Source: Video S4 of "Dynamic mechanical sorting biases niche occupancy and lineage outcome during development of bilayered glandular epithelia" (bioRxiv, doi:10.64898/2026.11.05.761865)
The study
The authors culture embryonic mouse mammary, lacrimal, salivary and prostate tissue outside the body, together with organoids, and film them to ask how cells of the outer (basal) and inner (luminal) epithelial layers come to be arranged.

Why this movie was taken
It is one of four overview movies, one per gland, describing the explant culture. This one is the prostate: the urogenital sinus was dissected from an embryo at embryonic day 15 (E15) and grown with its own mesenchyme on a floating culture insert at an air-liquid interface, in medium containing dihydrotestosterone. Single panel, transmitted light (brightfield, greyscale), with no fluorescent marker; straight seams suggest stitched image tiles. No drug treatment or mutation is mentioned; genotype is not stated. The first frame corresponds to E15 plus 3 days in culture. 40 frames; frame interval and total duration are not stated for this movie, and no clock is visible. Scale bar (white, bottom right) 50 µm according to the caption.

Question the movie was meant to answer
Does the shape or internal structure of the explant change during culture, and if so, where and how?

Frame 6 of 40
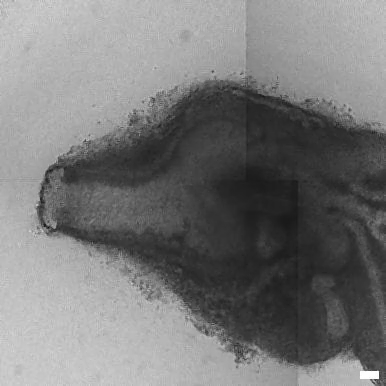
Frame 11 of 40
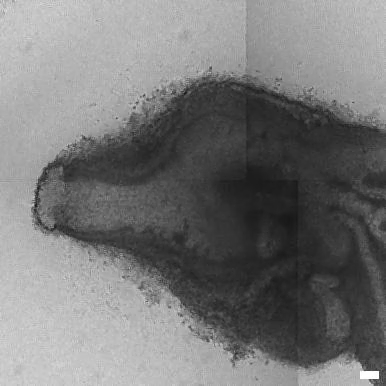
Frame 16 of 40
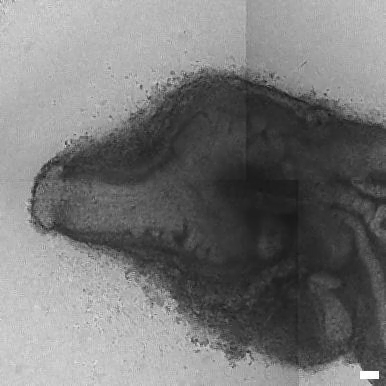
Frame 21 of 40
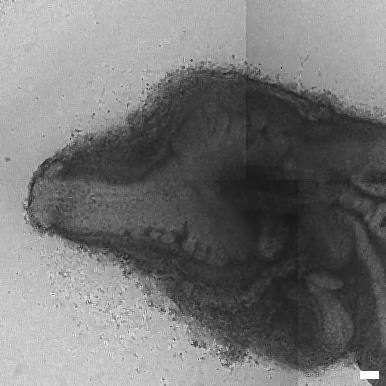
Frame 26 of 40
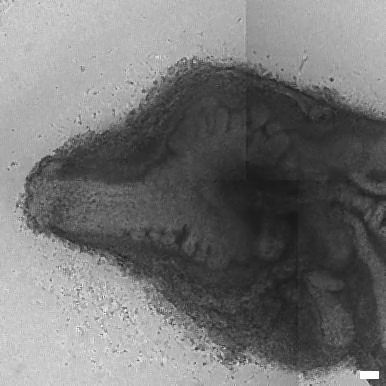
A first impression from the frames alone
Probable buds become visible in sequence along the upper border, from deep in the body toward the neck. Seen: beneath the shoulder, the deep cleft is the first mark (about frames 8-11). The lines between the finger-like profiles follow (about 9-16), then the hooked notch farther toward the neck (about 17-21), and last a cluster of small spiky indentations and rounded outlines on its neck side (about 28-40). On the lower border the first slit appears by about frame 6 and knobs are later added on the neck side. Inference: bud initiation may spread along the urogenital epithelium, with each new bud forming beside an older one, rather than all sites responding to hormone at once. The order could instead follow gradual thinning that reveals existing folds, because the thick tissue does not clear evenly.

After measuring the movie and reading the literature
Prostate buds appear at different times, without one-way wave
In one cultured embryonic mouse prostate, smooth tissue borders fold into rows of probable buds at different times, but the measured order does not run steadily from deep in the body toward the neck, and on the lower border it runs the other way if anything.

The order test came out against the claim and rests on one explant. The prostate forms when urogenital sinus epithelium buds into the mesenchyme around it under androgen. The first reader saw buds appear from deep in the body toward the neck. I placed 19 cleft sites and timed each in unwarped frames against 840 control placements on smooth tissue.

The folding is real. On the upper border a visible smooth edge becomes rough: near the neck roughness is below 0.8 px through frame 10 and 1.54 px at frame 19; on the lobe it goes from 0.5-0.7 to about 2 px, both at unchanged edge contrast. Of 19 sites, 15 pass the 95% control level, 11 of them after frame 1. At the stricter 99% level only 10 pass, 3 of 12 on the upper border, so timing there is soft. On the lower body side and beyond the seam, clearing or focus may contribute.

The one-way order is not supported. On the upper border onset is unrelated to position (Spearman 0.14, p 0.74, 8 sites); on the lower it runs the other way (-0.85, p 0.01, 7 sites; -0.60, p 0.15 at the stricter level), and three lower sites were positive at frame 1. Late clefts also appear on the deep side: 33 above, 21 below. Parts of the reader's account stand. The deep cleft is first on the upper border, though already present in frame 1; the notch passes at 21 as reported, with a shallow angle seen at 9-11; the neck-side teeth are visibly late, although only one of three passes. Finger lines are seen by 9-16 but pass only at 25-35. A bud inserted between older ones is suggested by the images but did not pass.

What is seen is staggered visibility. Epithelial identity of these marks, true initiation time and cause are untested. Fixed images from the paper support the basic change: straight prostate epithelium at E15 (Fig 3A) and finger-like buds at E15+5d (S1A, S2A).

The paper shows this explant mirrored in Fig 1B, whose T0 panel is already folded and resembles about frame 15, and counts branches in S1D, without discussing order. The nearest opened paper, PMC4211671, reports DHT-induced buds in 2-3 days in the same kind of culture. Only per-site timing in one filmed explant is left, and the most relevant bud-pattern papers could not be read. I take this as ordinary budding with staggered onset (75%) and of low interest.

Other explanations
1. Deep-to-neck spread. For: deep cleft first and neck-side teeth late on the upper border; notch at 21 after deep cleft at 1. Against: upper Spearman 0.14, p 0.74; lower -0.85, p 0.01; late deep-side clefts at 33 and 21. Likelihood 0.1, though a trend confined to the notch and teeth is not excluded.
2. Neck-to-deep order on the lower border only. For: -0.85. Against: -0.60, p 0.15 at the stricter level, three sites censored at frame 1, and deep-side contrast was lower at first, so deep clefts would be detected late. Likelihood 0.1, on that border.
3. Clearing or focus reveals old folds. Against near the upper neck and lobe: contrast flat. Remains possible beyond the seam, where no arc is seen in frame 1, and on the lower body side, where contrast rises from 0.020 to 0.037. Likelihood as main cause 0.1.
4. Mechanical buckling as the explant spreads, without specified sites: untested; compatible with the best explanation.
5. Stitching or drift: seams stay fixed while clefts move with tissue. Likelihood 0.01.

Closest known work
Nearest opened: PMC4211671: E15.5 female UGS on filters with DHT show visible buds in 2-3 days and are analysed at 5-6 days; retinoic acid acts with androgen on bud position and initiation. Same assay and budding; differs in female tissue, fixed endpoints, no per-bud onset. Left as new: only per-site timing in one filmed explant.
PMC4591331 (opened): smooth epithelium without steroid, extensive buds with testosterone; Nkx3.1 marks sites destined to bud. Endpoints only.
PMC5831806 (opened): budding from E16.5. PMC7364497 (opened): NKX3-1 two days before budding. PMC6451354 (opened): Edar not needed for bud number or size.
Not readable: PMC3602957, PMC3177998; Allgeier 2010 on ventral bud number and pattern was not found by search. Order data may be there, so absence from print is not established.

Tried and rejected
Warped kymograph: its 0.06 cutoff was below the largest neck-core control (0.064), and the warp carries late shapes back, so its onsets are superseded by a check. It called tooth sites 141 and 158 positive at frames 1 and 4, against the images. My first-draft claims that the notch is not later than reported, and that a between-bud cleft was measured at 27-28, did not survive a check (notch 21; that cleft never passes). A check in turn misses visible shallow marks: finger lines seen by 9-16 pass at 25-35, site 203,115 passes at 25 but ends at 0.052, and site 123,233 passes at frame 1 but only at 13 under the stricter level. Border tracing loses closed round buds late. Region-wide texture fell or was flat on the upper side. Figure pixels were unavailable to code, so figure matching is by eye.

